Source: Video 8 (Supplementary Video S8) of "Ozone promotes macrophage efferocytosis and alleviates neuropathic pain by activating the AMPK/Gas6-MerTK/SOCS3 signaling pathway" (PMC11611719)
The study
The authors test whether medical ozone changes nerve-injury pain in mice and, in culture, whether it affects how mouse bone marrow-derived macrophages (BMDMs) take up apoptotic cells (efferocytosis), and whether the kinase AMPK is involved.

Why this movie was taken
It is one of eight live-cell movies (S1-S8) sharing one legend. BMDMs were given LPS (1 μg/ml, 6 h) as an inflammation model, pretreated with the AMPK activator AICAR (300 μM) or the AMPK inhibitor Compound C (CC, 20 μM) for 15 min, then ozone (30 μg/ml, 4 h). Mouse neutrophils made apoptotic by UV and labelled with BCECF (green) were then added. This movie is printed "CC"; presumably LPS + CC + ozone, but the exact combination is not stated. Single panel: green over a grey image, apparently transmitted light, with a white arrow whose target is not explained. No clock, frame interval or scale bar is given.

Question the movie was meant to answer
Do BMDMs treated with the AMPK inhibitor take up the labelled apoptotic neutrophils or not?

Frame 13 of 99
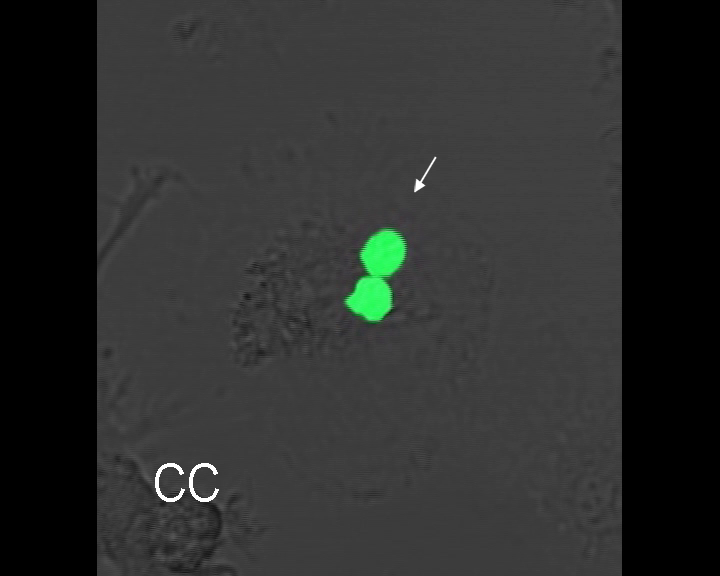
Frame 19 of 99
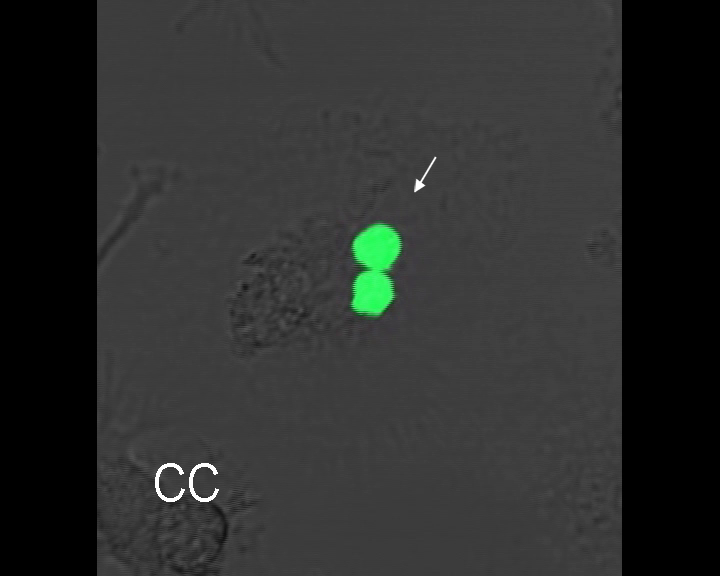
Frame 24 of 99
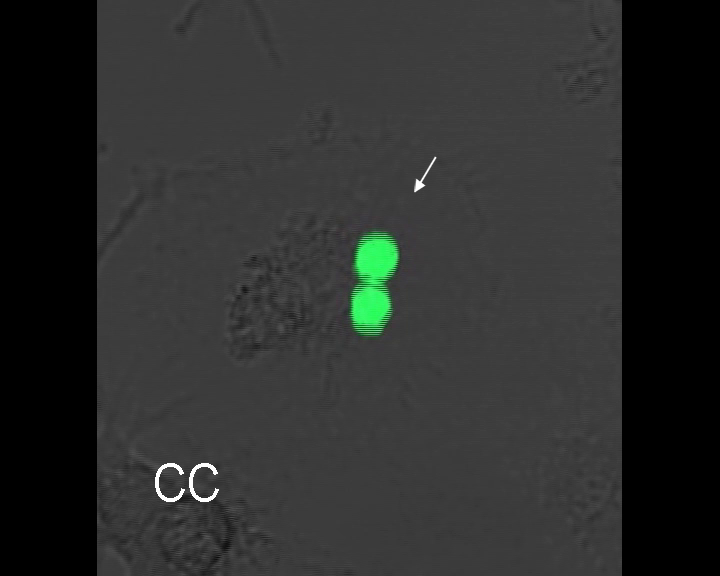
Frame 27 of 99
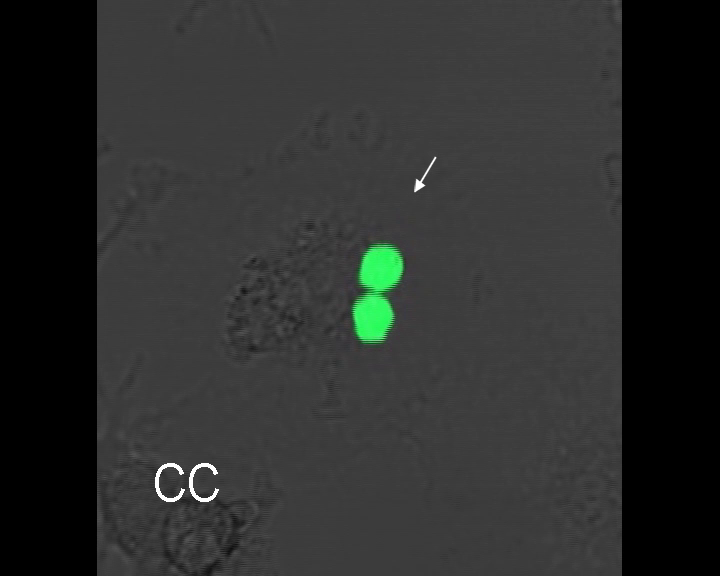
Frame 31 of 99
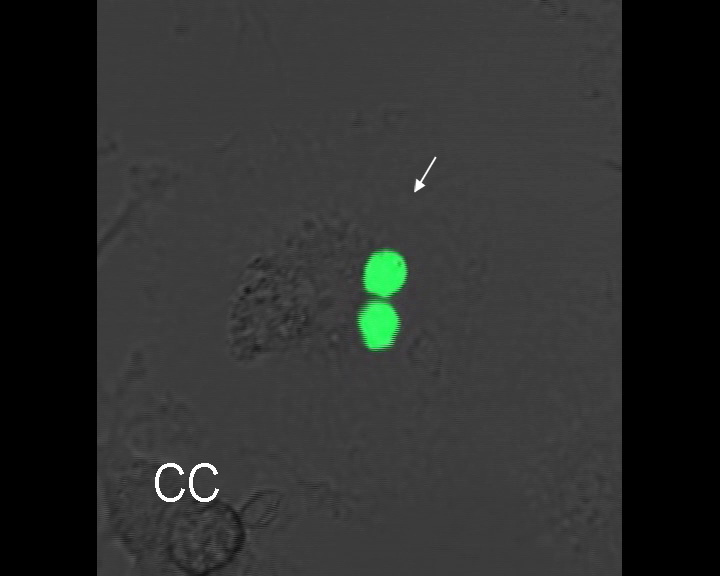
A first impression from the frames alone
Both corpses may turn slowly in the same sense, the inner one by roughly a third of a turn. The inner neutrophil's point faces the granular body around frames 9-13. A corner then lies between that side and the free end (about 19-24), a knob at the free end (about 40-57), and a nipple facing obliquely outward (about 68-85). My notes called these separate retractions and blebs, but they could be one lasting pole rotating. The outer neutrophil's dark mark also moves round its rim in the same sense, from its outward arrow-side edge (about 29-34), over the arrow-side pole (37-45), to the side facing the granular body (from about 51). The line joining the two corpses turns the same way, but by less. Corpses rolling against each other like gears would turn in opposite senses. Turning in the same sense therefore points to a shared driver, such as flow or shear of the macrophage surface beneath them. If real, rolling favours loosely bound, possibly external corpses over tightly enclosed ones, and would explain some of the changes in the outer one's dim patch.

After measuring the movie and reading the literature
Two clinging dead cells turn, but not together
Two dying neutrophils lying against one macrophage each turn slowly, but one turns steadily while the other turns forwards and then back, so one steady shared drive does not explain both.

A macrophage that has caught a dying cell may hold it still, swallow it, or keep pulling at it. The first reader suspected that two dying neutrophils were turning in the same sense, as if carried by one moving surface. The turning largely holds; the shared drive does not. All this rests on one pair of corpses, and nothing in the movie shows what pushes them or whether they lie inside or outside.

I separated the interlaced fields and tracked each corpse alone. The lower corpse turns. Its protrusion sweeps about 120° without a gap, from the side facing the granular body, past the free end, to the outward side. Matching the whole corpse gives about 92°. The direction was the same in all 12 repeat analyses, but the amount ranged from 5° to 112° when the centre was jittered. After frame 30, protrusion and body agree. Before that the protrusion runs about twice as far and the corpse has two corners, so the early part mixes turning with change of shape.

The upper corpse's mark also travels round the rim rather than fading and reappearing, about 90° between frames 25 and 57 (11 of 12 analyses). It then goes back by about 30° up to frame 75 (11 of 12), while the lower corpse goes on forwards. The later forward stretch is less sure, as the corpse dims, and its direction before frame 25 is unresolved.

So one of four episodes is securely opposite and one securely the same, though unequal. Steps agree in sign about half the time, and a weak negative link is not significant. Neither a steady common drive nor gear-like rolling fits throughout. Turning does not follow displacement. A push from the macrophage surface is my inference. I tried to measure whether the macrophage body itself turns and could not.

Elsewhere, a corpse in the AICAR movie turned while rounding up, one in the LPS movie turned the other way, and the LPS+Ozone+CC corpse hardly turned once bound. Two more movies were too weak to read. Nothing ties turning to the inhibitor, and the labels suggest this movie is the inhibitor alone.

Turning cannot tell outside from inside, because tightly wrapped beads in phagosomes rotate (PMC9512794). The source paper's relevant text, Figure 3 and supplement do not mention it, and my searches found no such report on apoptotic corpses. The finding corrects a reading of separate blebs and is of modest interest.

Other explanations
1) Shape change only (blebs retract and re-form). For: two corners at frames 18-27 and pole outrunning body twofold; wide jitter range, down to +5°. Against: pole-excluded match agrees after frame 30. About 12% for the whole; likely real for part of frames 1-27.
2) Shared driver in the same sense (flow or surface shear). For: both net CCW in the medians, and same-sense in frames 25-57 and probably 75-97. Against: secure opposite episode 57-75, unequal amounts, no positive step correlation. A driver that varies in space or time is not excluded. About 12%.
3) Gear-like rolling at the contact. For: opposite episode 57-75, negative though non-significant step correlation. Against: the longest episode is same-sense and unequal. About 8%.
4) Out-of-plane turning, focus or uneven dye loss moving the upper mark. For: dimming at 75-85, wide range there. Against: the sweep at 30-57 precedes it. About 8% as main cause.
5) Interlace artefact: the main trend remains in separate fields.

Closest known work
PMC9512794 (opened, passages): active rotation of phagosomes carrying 1 μm beads in RAW264.7 macrophages, coupled to microtubule transport. Same: macrophage cargo turns, and does so even when tightly wrapped. Differs: synthetic beads known to be inside; here a pair of apoptotic neutrophils whose inside/outside state is unknown. Left as new: only that two touching apoptotic corpses on one macrophage turn by different amounts and, for a time, in opposite senses.
Search summaries only, not opened: PMC5638882, rotation of rod-shaped endocytic cargo on the membrane; PMC5299216, a bead carried by lamellipodial actin flow; PMC7612538, live tracking of efferocytosis in Drosophila, rotation not mentioned in the summary.

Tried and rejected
Steady shared driver: rejected on frames 57-75 and on step signs. Opposite turning in frames 9-25: withdrawn as unresolved (9 of 12). Rolling tied to translation: no correlation. Rotation as a sign of external, loose binding: cannot tell, because wrapped phagosomes rotate and no outside-only label exists. Specific to CC: not supported, because turning is also measured in V6 and V2 and little in V7. Turning of the whole macrophage body: attempted, not measurable (correlations mostly 0.04-0.4), so not excluded; by eye the body keeps its outline. Engulfed-corpse control V5: too weak to use.

